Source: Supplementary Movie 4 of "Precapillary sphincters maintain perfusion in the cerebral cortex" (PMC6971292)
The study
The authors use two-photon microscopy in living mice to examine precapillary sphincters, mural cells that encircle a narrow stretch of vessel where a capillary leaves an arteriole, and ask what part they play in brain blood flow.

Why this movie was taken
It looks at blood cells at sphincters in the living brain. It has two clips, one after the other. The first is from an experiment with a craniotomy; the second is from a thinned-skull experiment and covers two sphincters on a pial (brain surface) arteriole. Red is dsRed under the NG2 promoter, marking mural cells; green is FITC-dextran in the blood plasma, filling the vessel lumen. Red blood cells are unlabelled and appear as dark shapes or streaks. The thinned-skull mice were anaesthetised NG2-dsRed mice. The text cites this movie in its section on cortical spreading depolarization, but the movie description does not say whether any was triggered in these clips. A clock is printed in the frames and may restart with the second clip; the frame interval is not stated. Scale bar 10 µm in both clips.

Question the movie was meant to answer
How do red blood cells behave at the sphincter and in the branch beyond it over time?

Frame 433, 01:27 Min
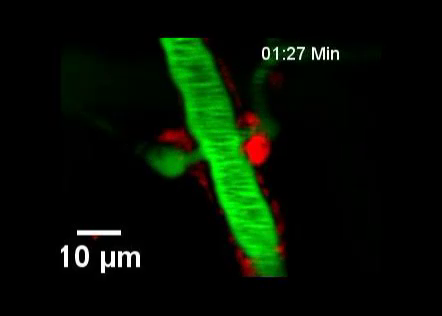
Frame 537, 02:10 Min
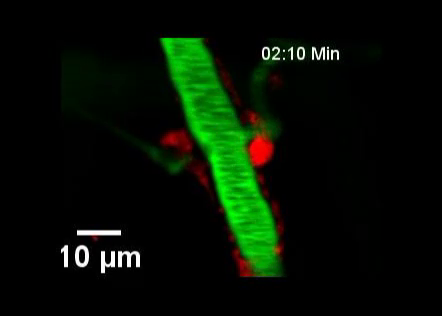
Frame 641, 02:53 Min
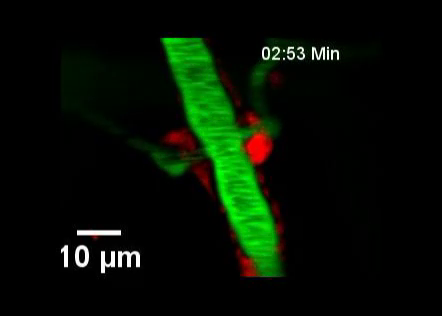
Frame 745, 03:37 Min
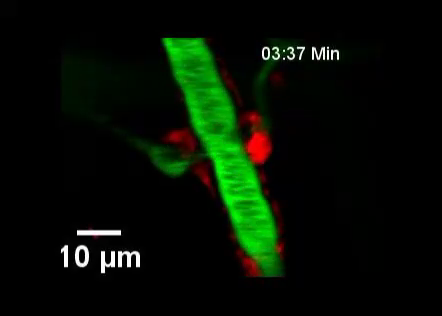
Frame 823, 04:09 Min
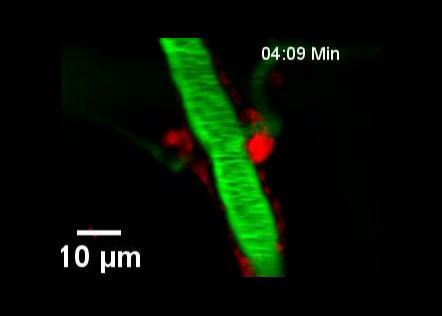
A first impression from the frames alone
Plugs appear to stop twice: first in the sphincter neck, then at the bulb's exit. Seen: three times (01:22-01:31, 02:20-02:23, 03:20-03:31) the same order occurs. The neck is dark and the bulb is a remnant. Neck and bulb then fill with uniform, streak-free plasma while the capillary beyond goes dark. Finally streaks and capillary return together. At 02:21-02:22 a cell-sized dark body sits inside the refilled bulb. Time at the exit (about 1-6 s) does not follow time at the neck (about 4-23 s). Inference: one poorly deformable cell, perhaps a leukocyte, lodges at two successive narrow places, so the bulb is a chamber between two traps. The background treats only the neck as the critical site.

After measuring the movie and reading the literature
Blockage at the sphincter relocates past the bulb
In one brain-surface branch of one mouse, 7 of 11 blockages of the narrow vessel mouth were followed at once by a dark plug just beyond the small swelling downstream, four of them holding flow for about two to six seconds, but the film cannot show whether it is the same cell or what kind of cell it is.

What matters most was not testable: no label shows cell type, and the step from neck to exit falls between sampled frames. Whether one cell stops twice is therefore open.

A narrow neck, the precapillary sphincter, joins the arteriole to each side branch. In the left branch the reported order of states is real. In 3 of 3 named events the neck is dark and the bulb a remnant; then neck and bulb fill with smooth plasma while a dark gap interrupts the capillary just beyond; then streaks and capillary return together. The exit states last 5.8, 2.5 and 4.2 s at 0.83 s sampling.

Scored over the clip, this state follows 7 of 11 completed neck stalls, against 1.1 expected from shifted traces and never more than 4. The thresholds were chosen after viewing. Only 4 of 11 exit states outlast one sampled frame, and that at 587 is weak. Four stalls have none, and two exit-type stops lack a scored neck stall. Arteriole and right mural cell brightness barely change at release, so a global focus shift is unlikely; a local tilt is not excluded.

An open neck without streaks implies a block downstream. Bulb area is about 20 square micrometres with the neck blocked, 52 in flow and 57 with the exit blocked, which fits a moving pressure drop, although stationary dark cells would also shrink the green area. The second stop creeps: about half a micrometre per second in the longest event.

The evidence against a single cell is substantial. Dark gaps also appear beyond the bulb at 9 of 14 neck-stall onsets. Gaps range from 1.4 to 12 micrometres, and several dark bodies in the bulb look multiple. A leukocyte, a short train of red cells, or a different cell waiting downstream all remain possible. Dwell times in seven events settle nothing.

The order did not repeat elsewhere. The right branch and the craniotomy clip show neck stalls without an established second stop. The depolarization movie has one stall beyond an open neck, with no neck stall first.

The paper reports red cells stalling at the sphincter and cites this movie; in the text, figures and supplements I opened, the block is not described as relocating. The nearest paper opened, PMC11537984, shows cells lodging where pericytes narrow capillaries. What remains new is small: an order of two blocking sites in one branch of one animal. Fast imaging with labelled leukocytes would decide it.

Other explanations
1. A different cell at the exit, already waiting there or drawn in by the surge, about 25%. For: dark gaps beyond the bulb at 9 of 14 neck-stall onsets, exit-type stops without a scored neck stall. Against: exit state at 7 of 11 releases against 1.1 by chance; coupling alone does not exclude this rival.
2. One leukocyte stopping twice (the first reader's claim; within the best explanation), about 25%. For: immediate hand-over, slow creep of a 5-6 um gap with plasma behind it. Against: no label, transfer unseen, several dark shapes in some bulbs, gap lengths vary about eightfold.
3. Sphincter muscle closing and opening alone, about 10%. For: the neck is much wider on release. Against: a streak-free open neck needs a block downstream. It may contribute.
4. Out-of-plane shift alone, about 5%. Against: arteriole and right mural cell nearly unchanged at release (196 to 194, 192 to 184, 190 to 181). The left mural cell does fall 63 to 53 and 61 to 52 at two releases, so the wall moves locally, and tilt of the dim capillary could explain part of its darkening.
5. Splice, repeated frames or saturation, under 5%: no near-identical consecutive sampled frames; compression blocks are visible in the dim capillary and limit gap edges.

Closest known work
Nearest opened apart from the source: PMC11537984 (passages): in AD mice blood cells, including labelled neutrophils, stall near pericyte somata where capillaries narrow. Same: cells lodge at narrow places for transient or prolonged times. Differs: no sphincter-bulb sequence in the passages read. Left as new: only the order neck, then beyond the bulb, in one branch.
PMC6971292 (source, passages read): RBC stalling at the sphincter, same movie; no second site described.
PMC10495839 (opened, passages): most brain capillary stalls last under 8 s, neutrophils suggested for longer ones; no sphincter-bulb sequence found.
PMC12634987 and PMC10762554, opened in passages: sphincter and bulb physiology and structure; no stall results found.
PMC12340613 (opened, passages): stalls lower oxygen; no site sequence found.
Abstract openings only: PMC8395146, PMC3603890.

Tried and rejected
Global focus shift or drift: rejected from arteriole and right mural cell intensities. Chance coincidence of exit state with release: rejected by circular shifts, with thresholds chosen after viewing. Dark gap as a unique mark of the released cell: rejected, 9 of 14 onsets also show one. Gap length as a cell-type test: not decisive. Dwell-time correlation: 7 events, uninformative. Right branch, craniotomy clip and CSD movie as replicates of the order: not established. Searches for a two-step stall at sphincter and bulb: none found.

